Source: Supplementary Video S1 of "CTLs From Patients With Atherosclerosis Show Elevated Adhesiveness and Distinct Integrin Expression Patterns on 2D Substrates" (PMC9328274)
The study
The authors sort CD3+CD8+ cytotoxic T-lymphocytes (CTLs) from the blood of patients with atherosclerosis and healthy donors. They seed them on plastic, bare or coated with fibronectin, patient plasma, conditioned medium from atherosclerotic plaques, or combinations, and compare adhesion, motility and expression of integrins and chemokine receptors.

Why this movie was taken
It is a representative film from the random walk assay, showing CTLs of patient 1 on fibronectin-coated plastic, with no ligand gradient applied. Live phase contrast, ×20 objective, about 36.5–37°C, filmed after 24 h of incubation. There is no fluorescent marker. Coloured, numbered lines are tracks of individual cells made with MTrackJ; each colour is one tracked cell. The last frame shows tracks alone on black. Single panel, 270 frames, 30 s between time-lapse frames; no clock is printed. The white scale bar has no stated length.

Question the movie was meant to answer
How do individual CTLs attach and move on this surface over the observation period?

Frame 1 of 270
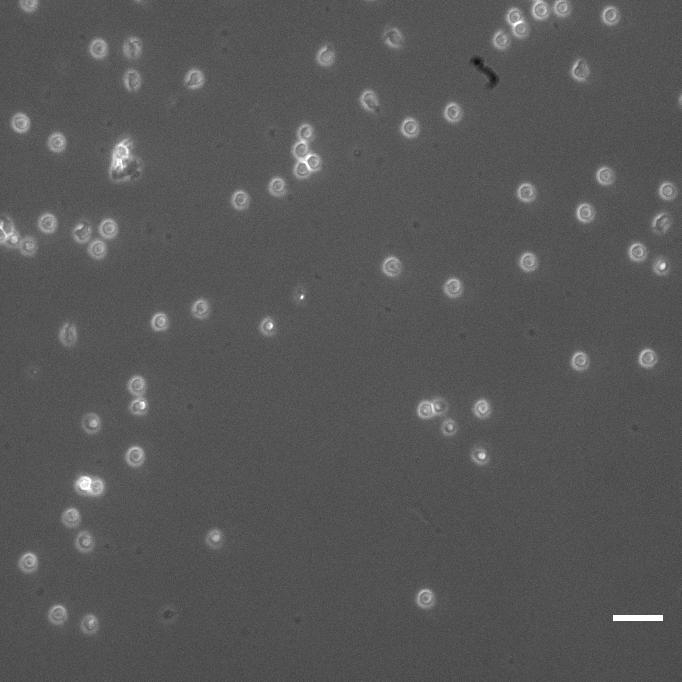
Blood-derived cytotoxic T cells from a patient with atherosclerosis lie over fibronectin, a matrix protein that T cells are known to bind mainly through the integrins α4β1 and α5β1. In circulating T cells these integrins are mostly held in a low-affinity state; chemokine or antigen-receptor signals, acting through Rap1, talin and kindlin, switch them to firmer binding. A motile T cell then polarises, with actin polymerisation pushing a leading edge forward while myosin II contracts the rear uropod, giving fast amoeboid crawling on weak, short-lived contacts. With no ligand gradient here, the assay asks how many cells attach and crawl by themselves, and whether they keep a direction.

After 24 h on the coating, most cells show no sign of spreading: they are round, with a bright phase halo that indicates a tall body. A minority are elongated, notched or less refractile; these may be flattening or polarising, or may be loose cells seen side-on. Most cells sit singly, but some touch in pairs or small clusters. A few contain a very bright, compact spot and may be dying, and one irregular clump could be aggregated cells or debris. One frame cannot separate firm adhesion from settling or drifting, nor show who is migrating; displacement over time will.

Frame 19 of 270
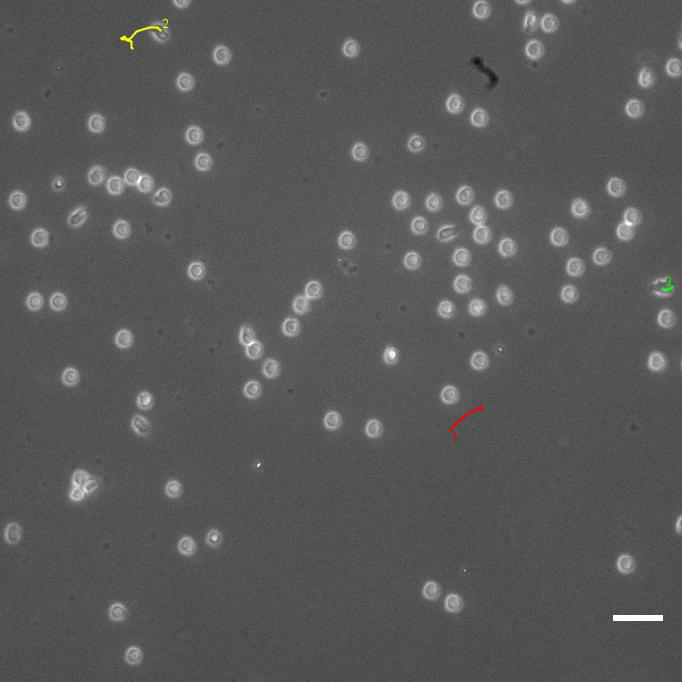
Only a small fraction of these T cells grip the fibronectin, and three of them crawl within the first 9 minutes, two against the medium flow. The round, halo-bright cells are almost completely replaced: loose ones shift about two cell diameters every 30 s in one common direction, far too fast for amoeboid crawling, so medium flow probably carries them. Anchored cells keeping their place argue against stage movement.

Cell 1 goes through the whole cycle. It sits round at its site at first, spreads within about a minute, then lengthens and crawls about two diameters upstream in four minutes. It rounds up and is gone within a further minute, probably because its integrin bonds failed. Drag cannot explain movement into the current.

Cell 2 stays within about half a diameter for five minutes, then moves some one and a half diameters downstream. It does so as an elongated body roughly nine times more slowly than the drift, which fits pause-and-run crawling, although drag may help. Cell 3, dark, spread and irregular, enters from beyond the downstream edge of the field and is already creeping upstream.

A small cluster also holds its place while its arrangement changes, probably because at least one member is attached and passing cells stick to it.

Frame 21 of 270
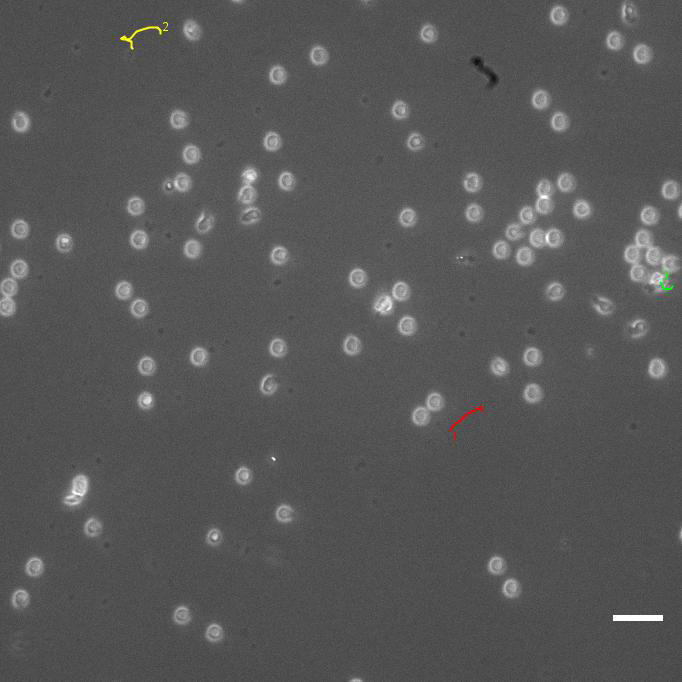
The loose T cells are being swept along together. Over this minute, round cells move several diameters in the same direction, some as pairs that keep their spacing, and even a non-living speck shifts downstream. That supports medium flow over crawling.

Cell 2's grip fails. It stays at the end of its path for another 30 s, rounding up, and in the next 30 s it has probably become the round cell about one and a half diameters downstream. That jump matches the drift and is several times faster than its earlier run, so loss of spreading and loss of adhesion come together.

Cell 3 stays anchored and edges upstream by less than half a diameter, with several round cells now crowded against it. They may be caught by brief cell–cell contacts or simply passing.

Several round cells with a bright central spot also stay put, so attachment here need not mean spreading, motility or health. The small cluster now shows two bodies instead of three, through loss or overlap.

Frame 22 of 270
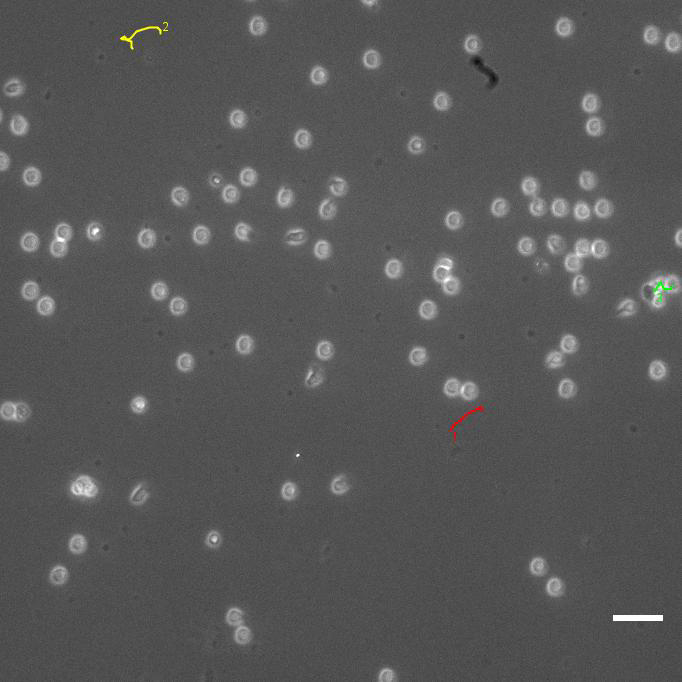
Medium flow continues to sort the bound T cells from the unbound. In 30 s most cells drift about two diameters the same way, several as pairs, one of them rotating. If a cell is 7–8 µm wide, that is roughly 30 µm/min, well above the ~10 µm/min typical of crawling T cells. The round cell that is probably detached cell 2 moves on too, and track 2 does not grow, which supports lost grip.

Elongated and notched cells drift as well, and some change profile on the way, so tumbling fits these shapes better than flattening or polarising. A round body should look the same from every side, so the notched ones are probably cup-shaped; deformed lymphocytes or leftover red cells could both look like this, and no marker here separates them.

Cell 3 stays anchored as a dark, spread body and advances a further third of a diameter upstream. Most of the crowd has gone and about two round cells remain in contact, suggesting mostly passing encounters. A few round cells, including some with a bright central spot, hold still without spreading.

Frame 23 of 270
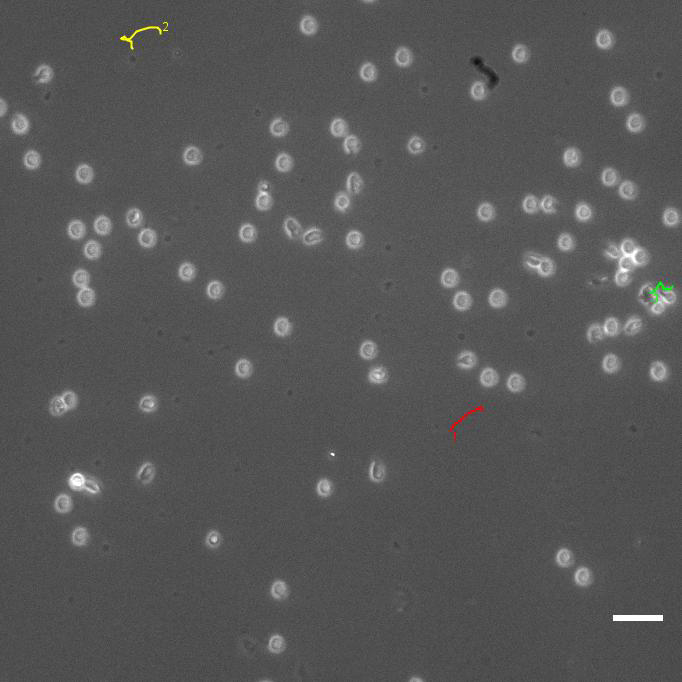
Medium flow still governs most of these T cells, and cells carried at slightly different speeds now bump together. Most shift about one and a half to two and a half diameters the same way in 30 s, and the non-living speck makes a comparable move. Five cells that lay loosely near one another just upstream of cell 3 have closed into a compact group while drifting. Weak cell–cell adhesion, such as LFA-1 binding ICAM-1, could hold them, but simple collision explains this equally well.

At least one drifting cell changes from a notched, rounded profile to a narrow one, which again fits tumbling, though active shape change cannot be excluded.

Cell 3 remains anchored and keeps creeping upstream, by only about a quarter of a diameter this time, with its dark, spread front ahead of the round cells that jostle its rear. Collisions with drifting cells would push it the other way, so slow crawling is the likelier cause. Two round cells with a bright central spot hold still without spreading. The small anchored cluster keeps its place, now showing a bright round cell beside a narrow one. Tracks 1 and 2 do not grow.

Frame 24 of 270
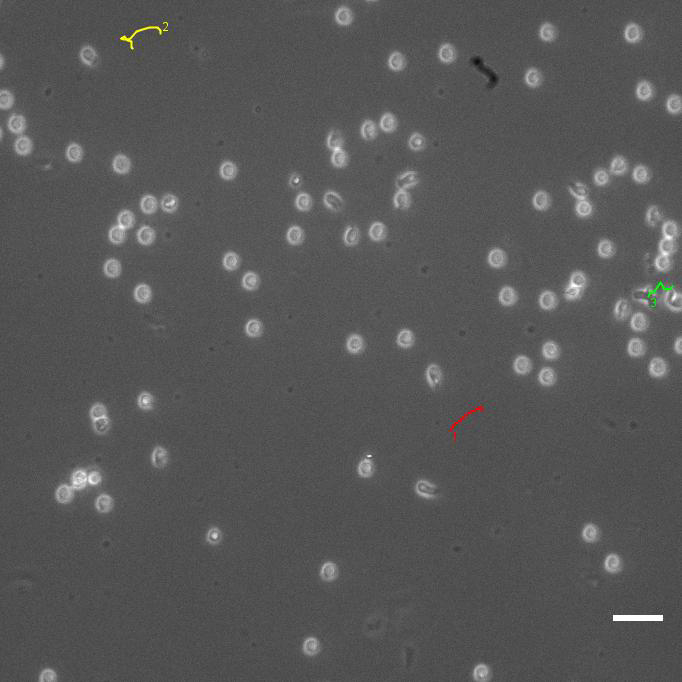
Medium flow still carries most of these T cells about two diameters in 30 s, and the cell–cell contacts it creates look brief. The compact group of five that formed upstream of cell 3 has opened as it drifts: three probably remain as a chain, with a fourth loose beside it. That favours collision or weak sticking over firm LFA-1-type adhesion. Other pairs travel together but rotate, while a few separate. The non-living speck keeps pace with the cells, and a narrow drifting cell swings to a new orientation, supporting passive tumbling.

With most of its crowd gone, cell 3 is exposed as a dark, elongated body at the inner end of its track, pointing upstream. It remains spread and moves a little further that way, in line with the slow advance it has kept since entering the field, so it is crawling and not merely held. Several round cells with a bright spot stay put, yet a small one drifts, so this feature does not predict attachment. In the anchored cluster the bright cell holds, while its narrow neighbour now looks round, by turning or replacement.

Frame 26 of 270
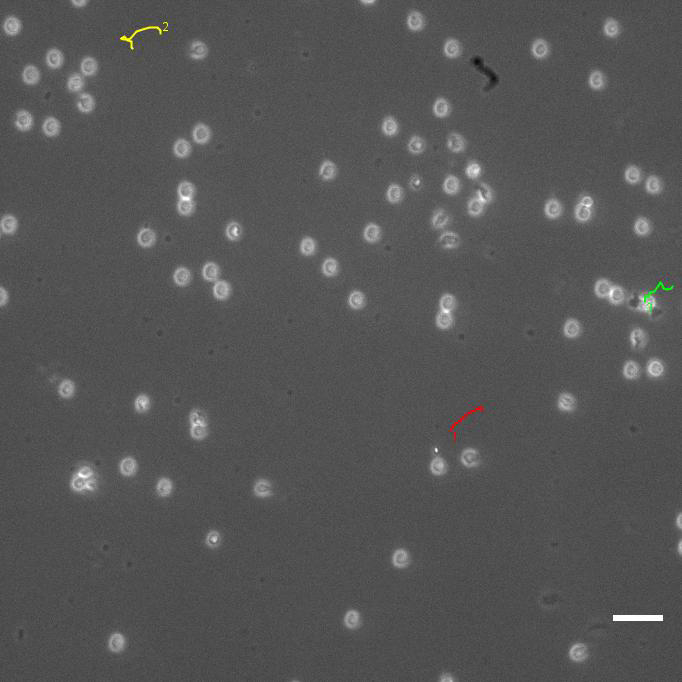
Adhesion among these T cells remains rare, with medium flow carrying most of them about one and a half to three diameters per 30 s in the same general direction. The chain that had passed near cell 3 is no longer in view, and another pair has closed up while drifting toward that cell.

Not every cell pair is adrift. Upstream of cell 3, a round cell and a narrow one keep their place, while a third cell probably touches them briefly and moves on. The narrow partner becomes smaller, rounder and brighter, perhaps by pivoting on an attached neighbour or by contracting. Three round cells with bright central spots also stay put without spreading.

Cell 3 creeps a further quarter of a diameter upstream with its dark, spread front leading, while a bright, compact body sits against its rear and persists for at least 30 s. This is probably a drifting cell caught on it, though contraction of cell 3's own rear could look similar. A cell drifts past the end of track 2 without extending it, consistent with passage rather than capture.

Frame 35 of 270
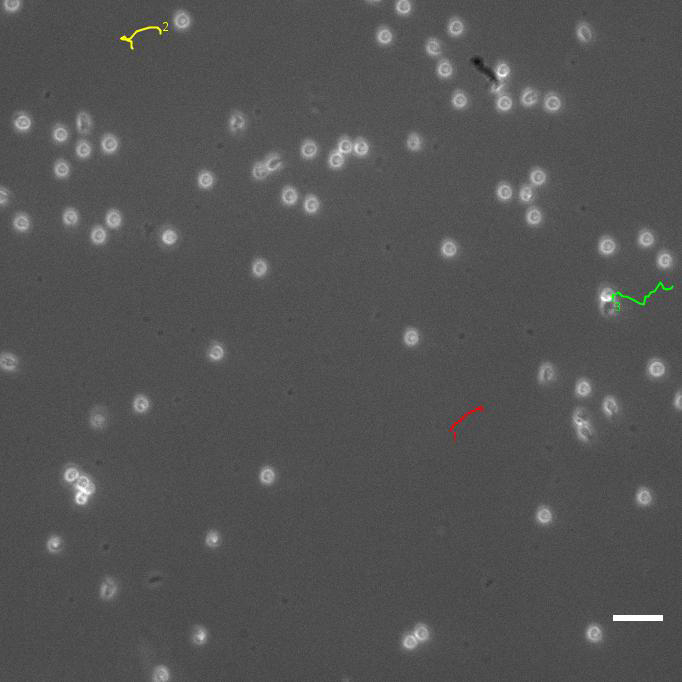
Cell 3 now makes clear headway against the medium flow. Its granular body and track advance about two cell diameters upstream in 4.5 minutes, while loose cells and the non-living speck drift the other way. Drag or collisions with drifting cells would push it downstream, so this is active crawling.

The cell barely moves for about 1.5 minutes, steps nearly one diameter, then advances more evenly. Its front stays dark and spread while a separate bright, round body rides at its rear or side, so part of its changing brightness comes from a caught cell, probably held by cell–cell contact, and not from contraction. The steps still fit repeated attachment at an actin-driven front and release at the rear. At roughly 3 µm/min, assuming 7–8 µm cells, it is slow for a T cell.

Weaker contacts fail: the pair upstream of cell 3 holds for about three minutes, gaining and losing neighbours, then leaves its site. The other anchored cluster stays but repeatedly rearranges, now showing about four bodies, probably by catching drifting cells. Several isolated round cells remain fixed without crawling.

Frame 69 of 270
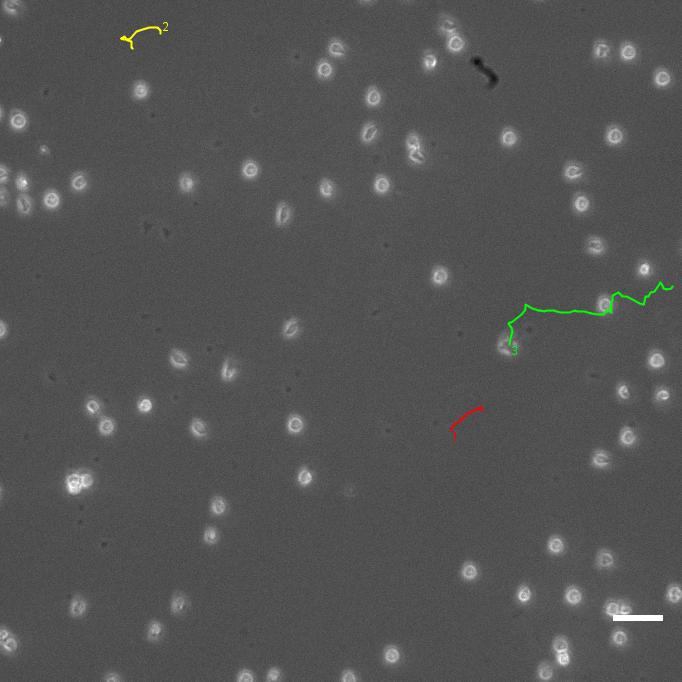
Cell 3 sustains its crawl, the clearest active migration so far. Over 17 minutes it covers about seven cell diameters, keeping nearly one upstream heading for about four, then turning sharply aside. It averages about 3 µm/min, as before, with its fastest stretch early. For the first few minutes a small bright cell still clings to it, yet does not slow it. After that it stays flattened, with little halo, and spreads crosswise around the turn, probably as a new leading edge replaces the old one. Persistence broken by a turn fits a random walk. In other work, T cells crawl upstream on ICAM-1 but downstream on VCAM-1 alone [PMC6527389]; one cell under weak drift cannot show flow sensing.

Most other cells have been replaced, and the loose ones still drift about two diameters every 30 s. A few round cells hold their sites without crawling, showing that adhesion alone is not enough for migration. One fixed cell gains a partner that stays about ten minutes, shifting around it, so cell–cell contacts on an anchored base can outlast those between drifting cells. The older cluster gains neighbours, then shrinks to about two or three bodies. Tracks 1 and 2 remain unchanged.

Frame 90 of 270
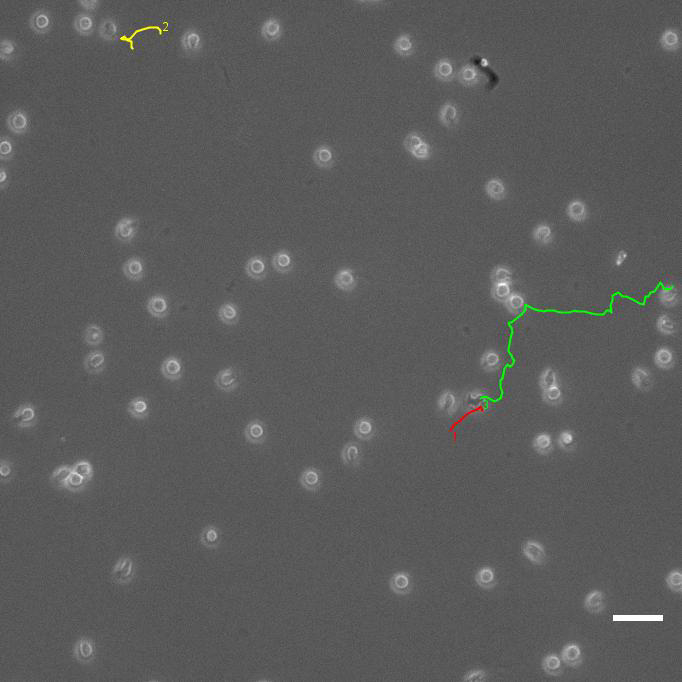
Cell 3 keeps crawling on its own while medium flow still carries the loose T cells. Over 10.5 minutes its path grows by roughly four cell diameters, about 3 µm/min with the same size assumption. It goes mostly across the flow with small zigzags and bends back upstream near the end. It is slow at first and somewhat faster after the midpoint. Its body stays dark, granular and irregular, and finishes drawn out along the new heading. This fits repeated replacement of the actin-driven front on short-lived integrin contacts, though phase contrast shows neither.

Flow has not weakened: loose cells still drift a little over two diameters per 30 s in the earlier direction. A much smaller bright speck, probably the same one throughout, goes the same way at only about one diameter per 30 s, perhaps because it lies deeper in the slow layer near the plastic. Neither motion can account for cell 3's path.

At least two round cells hold their sites without crawling. An anchored pair endures, despite briefly looking single, and the older cluster again shows three or four bodies. Three cells now touch near cell 3's earlier turn, too recently to call adhesion. Tracks 1 and 2 remain unchanged.

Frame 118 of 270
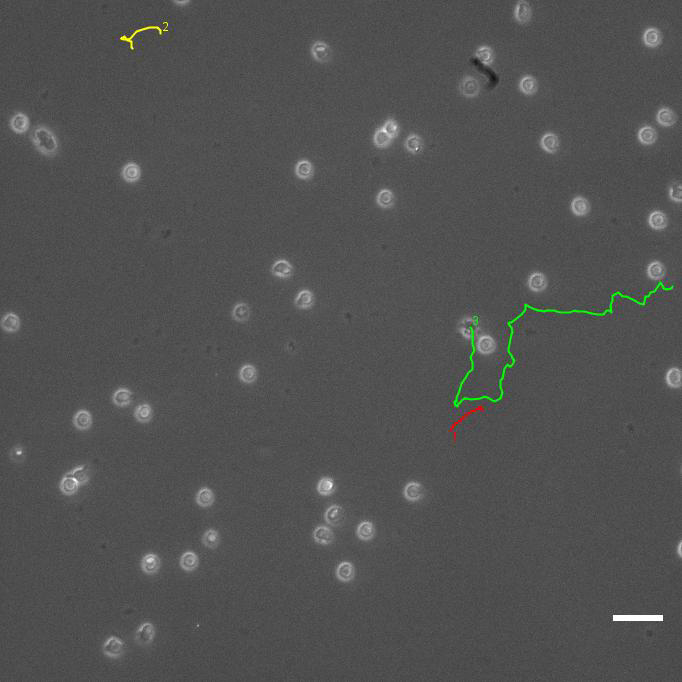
Cell 3 keeps crawling but loses direction, as expected for a random walk. Over 14 minutes it adds five to six cell diameters of path, still about 3 µm/min with the same size assumption, yet ends only three to four from where it began. It creeps upstream, nearly stalls for about 4.5 minutes, then turns sharply and runs faster across the flow, opposite to its previous crosswise leg. This pause suggests loss of one actin-driven front before another dominates, though passing cells blur its outline. Its upstream bias therefore does not persist, which weakens flow sensing as an explanation.

The loose population turns over again, so drift probably continues. The three cells touching near cell 3's earlier turn separate within 2.5 minutes, so that contact was transient. At least three round cells hold their sites without crawling. The long-lived anchored pair finally loses a partner, leaving one cell fixed, while the older cluster fluctuates between about four and two bodies.

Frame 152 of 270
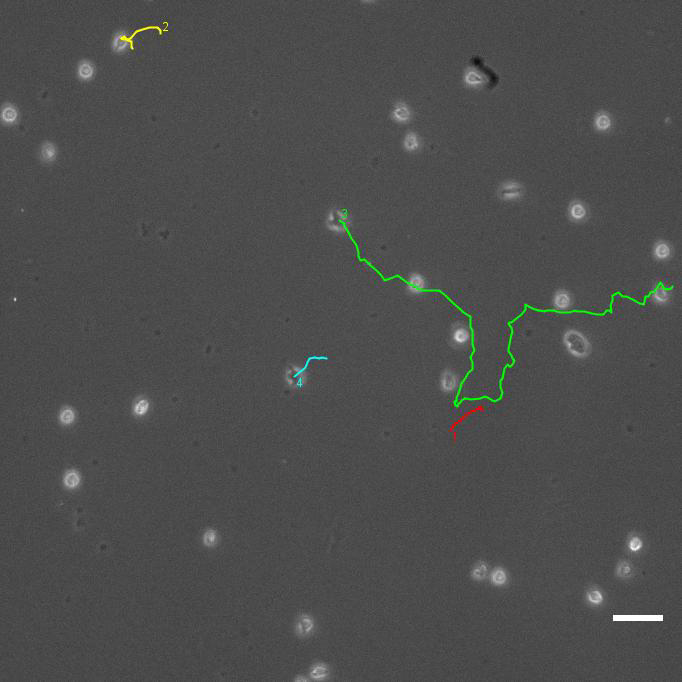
Cell 3 enters its longest directed run so far, and a second T cell is caught from the flow and starts crawling. Over 17 minutes cell 3 adds about ten cell diameters of path, roughly 4 µm/min with the same size assumption, and ends about nine from its start. It heads upstream and partly across the flow. It draws out and later compacts again, consistent with actin-driven protrusion and then rear retraction, though a touching cell could mimic the stretch. A large oval body, probably the same one throughout, brushes past it and drifts about 30 diameters nearly the opposite way, so flow persists. The upstream heading has returned, but random turning could still explain it.

Cell 4 shows how quickly attachment can lead to motility. No cell occupies its site until a round one, probably arriving with the drift, stops there; within about a minute it is lobed and dark inside, and it moves about two diameters upstream in the next three minutes. Its integrins and actin were probably ready to engage on contact.

At least three round cells hold still without crawling. What is probably the older cluster shrinks to one fixed cell by mid-interval, showing its attached member outlasted its partners.

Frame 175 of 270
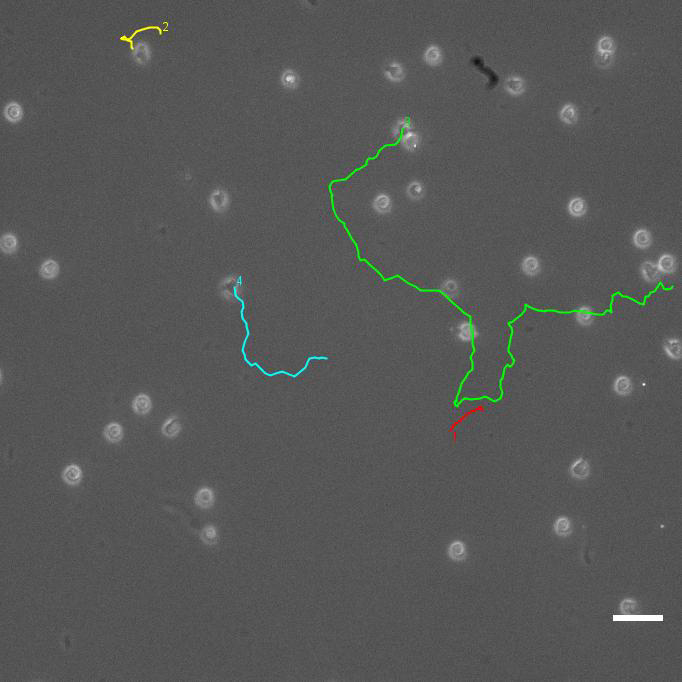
Two T cells now migrate steadily at once, and both turn without stopping. Over 11.5 minutes cells 3 and 4 each add about six cell diameters of path, roughly 4 µm/min with the same size assumption, so cell 4's start has become sustained crawling. Cell 3 slows, turns sharply after about four minutes, then runs across the flow and partly downstream. Cell 4 crawls upstream for a similar time, then bends across the flow. Losing the upstream heading favours a persistent random walk over flow sensing, though two cells cannot settle this.

Both stay flattened and lobed with little halo, while at least four round, halo-bright cells hold their sites without crawling. The crawlers have probably polarised their actin and myosin; the fixed cells probably have attachment without that polarity. Round cells repeatedly touch cell 3 but do not halt it. Most loose cells are again replaced, consistent with continued drift, and tracks 1 and 2 remain unchanged.

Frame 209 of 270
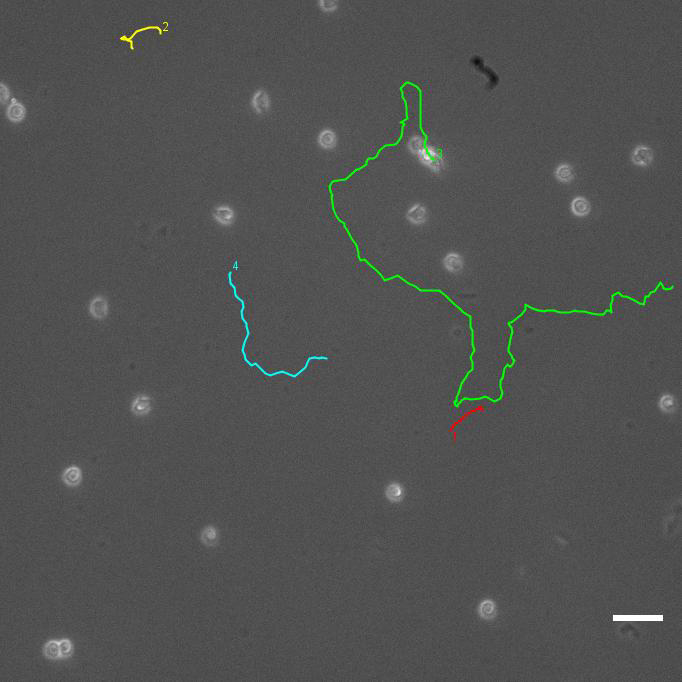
Crawling proves reversible: cell 4 loses its place on the fibronectin soon after this 17-minute interval begins, while cell 3 doubles back. Cell 4 adds less than one diameter of path, still looks lobed at its last tracked position, and 30 s later is gone. It probably detached and was swept off, suggesting that polarised crawlers can also lose their weak integrin contacts.

Cell 3 adds roughly seven diameters of path, about 3 µm/min with the same size assumption, but ends only two to three from its start. It is slow beside a fixed round cell, crawls away across the flow, makes a hairpin turn near the middle, then returns past that same cell. This looping fits a random walk, although attraction to the neighbour cannot be excluded. At the turn a drifting round cell meets it and stays. From then on a bright, compact body rides on cell 3 as it crawls, so its brighter, then elongated outline is two cells and not simply contraction. The hitchhiker is probably held by cell–cell adhesion, and it does not stop the crawl.

About six round cells stay fixed without crawling. Loose cells are replaced and become sparser.

